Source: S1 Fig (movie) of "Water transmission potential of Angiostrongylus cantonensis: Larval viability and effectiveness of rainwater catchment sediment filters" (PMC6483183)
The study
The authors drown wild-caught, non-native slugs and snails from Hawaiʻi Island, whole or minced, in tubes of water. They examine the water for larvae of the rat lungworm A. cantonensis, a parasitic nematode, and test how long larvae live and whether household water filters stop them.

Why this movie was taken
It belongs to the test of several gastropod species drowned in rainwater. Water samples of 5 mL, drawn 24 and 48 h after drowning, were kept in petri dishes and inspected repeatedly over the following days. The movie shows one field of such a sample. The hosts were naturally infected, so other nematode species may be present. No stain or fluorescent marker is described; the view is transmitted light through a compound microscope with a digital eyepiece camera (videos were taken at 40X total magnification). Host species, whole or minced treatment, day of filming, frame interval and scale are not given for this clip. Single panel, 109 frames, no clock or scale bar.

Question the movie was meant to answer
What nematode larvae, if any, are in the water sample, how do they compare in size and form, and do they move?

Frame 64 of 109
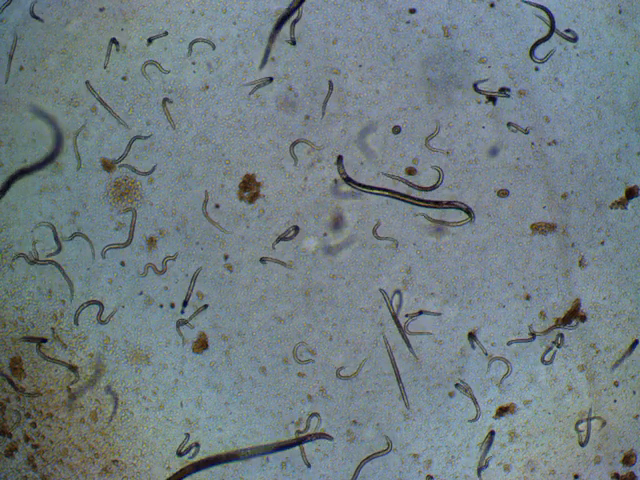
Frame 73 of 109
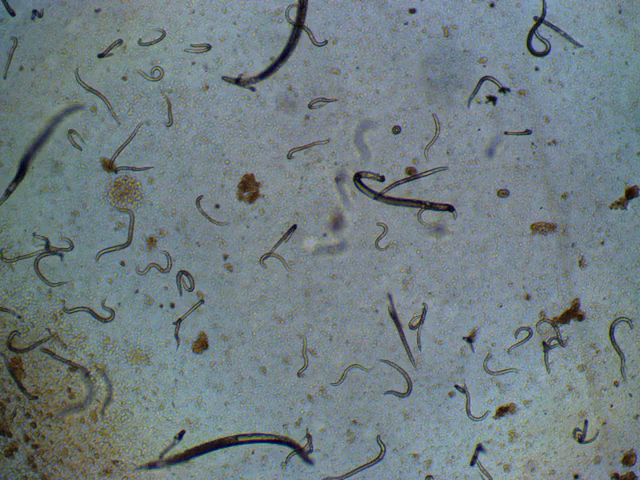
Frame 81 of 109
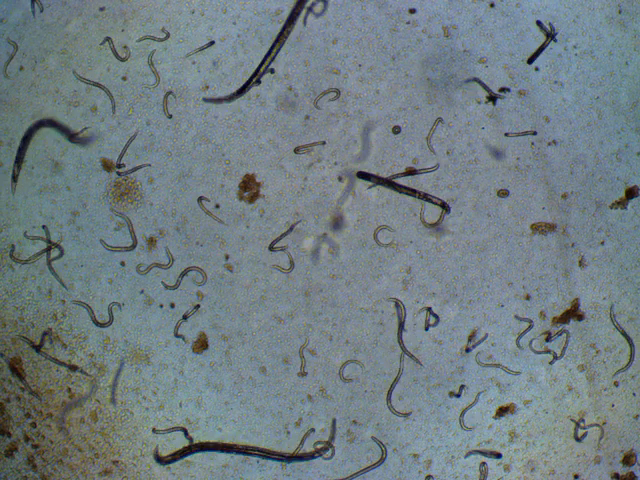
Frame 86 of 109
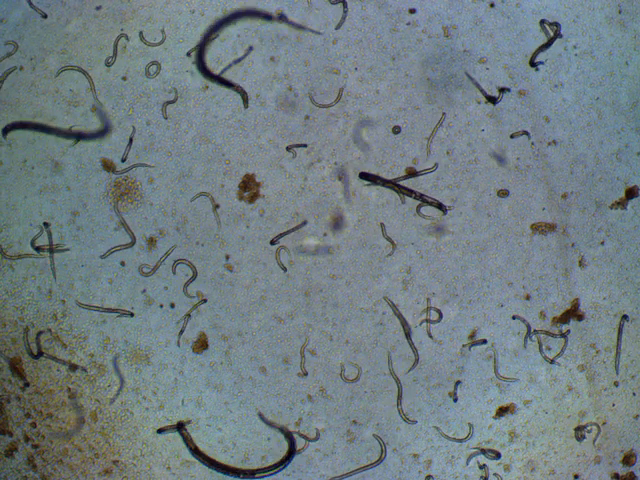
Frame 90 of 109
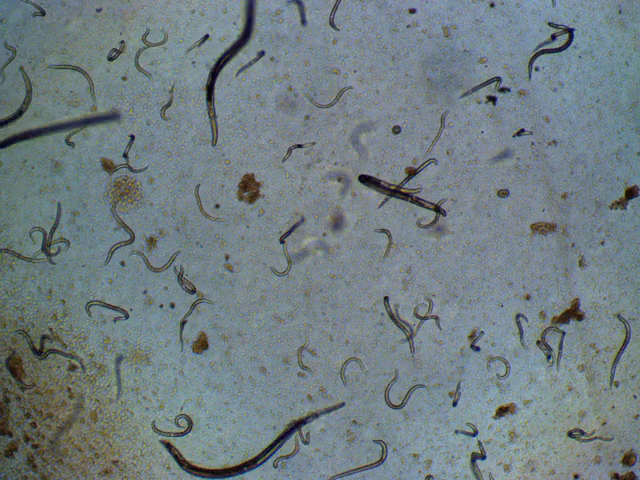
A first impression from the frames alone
One slow bend appears to travel from the presumed head end to beyond mid-body, turning the worm around. The frames show the worm nearly straight at 64, with a small hook at one end by 68 and a longer hook at 73-78. It is a rod at 81-90, a hairpin at 93-97, and by 104-109 the once-hooked arm is the longer one. The turn shifts only modestly in the field, while the opposite end draws steadily toward it. The notes treat these as separate hooks, a tilt and a hairpin. One economical reading is a single bend passing along the body while the worm slides around it, giving a U-turn. In C. elegans a deep bend of this kind reorients the animal. Here it would be a slow version in a large worm among thrashing small ones. Tilt shortens the trailing arm late on, so part of the change may be projection.

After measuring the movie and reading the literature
Large worm reverses its front by travelling bend
One large worm, in water from a drowned slug or snail, hooks its front end back and shifts that bend down to about mid-body, leaving its front half pointing the other way, rather like the turn known from laboratory roundworms.

This rests on one event in one worm, with no second movie. Three things the claim needs could not be tested: frame times, a focal stack, and the 13 frames (79-91) when the loop is edge-on. What drives the bend is also untested.

The clip shows many small thrashing nematodes and several larger ones in water from a drowned gastropod. The central large worm carries its own rulers: a pale front section meeting dark gut about 39 px from the tip of a roughly 185 px body, and light granules in the rear. The pale section resembles the oesophagus in Fig 4a, so the hooked end is probably the head.

If a fixed bend merely rolled or tilted, these landmarks would keep their place. They do not. The bend lies about 15 px ahead of the junction at frame 68, 14-20 px behind it at 78, about 30 behind at 92 and about 70 behind at 104. Hand and automatic junctions agree on this course, though they differ by about 11 px at frames 70 and 96. Meanwhile the rear granules approach the bend, from 114 to 44 px. Fixed debris moves 0.3 px or less. Close-ups show the clear patch drawn up to the turn at 66-70.

The reading needs narrowing. The body slides around a nearly fixed turn only from 68 to 92. After that the head stays beside debris and a small worm, the turn moves about 30 px, and the tail is drawn in and out of focus; tangling may contribute. Travel stalls at 104-108 at about 50-60% of the body, and the bend opens from about 165° to 99°. The front half is reversed; the worm as a whole has not turned. An earlier hook moved only about 10 px past the junction before opening. Other large worms bend deeply but are blurred or leave the field, so none counts for or against.

The source paper cites the clip for abundant, vigorous, varied-sized larvae and notes S and Q swimming. Results, Figs 1, 3 and 4 and both tables show no such turn. The nearest opened work, on C. elegans, describes the omega turn as a curvature pulse travelling head to tail, and another describes folding in half by rolling. What remains new is one partial case in an unidentified worm. Ordinary large undulation cannot be told apart from it here. The bend travel is real; its interest is low.

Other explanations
1. Roll or tilt only, no bend travel (about 7%). For: loop rolls edge-on between 78 and 79; length is foreshortened; tail blurs from 96. Against: landmark crossing at 68-78 precedes the roll, and rear granules and front junction move oppositely relative to the bend.
2. Two bends, one lost in 79-91 and another formed behind it (about 10%). For: 13 frames unmeasured. Against: same side and dish position, and an offset step of only +14/+20 to +30/+31.
3. Passive drag or tangling as main cause (about 8%; may contribute late). For: small worms overlap the front and tail, a blurred worm lies beneath the neck at 63-70, and the head stays by debris from 92. Against: debris is still, and no worm is seen holding the hooked tip at 66-70. Not excluded.
4. Large-amplitude ordinary forward undulation. Not separable from an omega-like bend in one event; it would make the case more ordinary. It is a question of label, so it is not given a share.

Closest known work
Nearest opened: PMC5030097 (keyword passages): C. elegans omega turn is a large curvature pulse that propagates head to tail and reorients by about 180°. Same: one deep bend, head to tail, front reversed. Different: known species, timed, complete, after a reversal.
PMC11057871 (keyword passages): simulation of C. elegans sequences including omega turns.
PMC9798981 (keyword passages): C. elegans folds in half in the omega turn, described as by rolling the body.
PMC6062986 (abstract only): touch-evoked omega turn.
PMC10090585 (keyword passages): A. cantonensis free-swimming L3; no turn in passages shown.
Searches on parasitic and slug nematode turning returned no direct match.
Left as new: only one partial case in an unidentified worm from a gastropod-water sample.

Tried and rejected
Drift: rejected.
Unrestricted bend finder took the head hook at 108; restricted to s>30 px for frames 92 on, a choice that assumes the main bend.
Automatic junction disagreed with the hand pick at 70 and 96; both are reported.
My first statement that the earlier hook 'did not travel' was too strong: it moved about 10 px before opening, and the hand traces at 57 and 60 are noisy (±39, ±11).
Other large worms as repeats: not measurable in full.
Speed, size and species: not determinable.

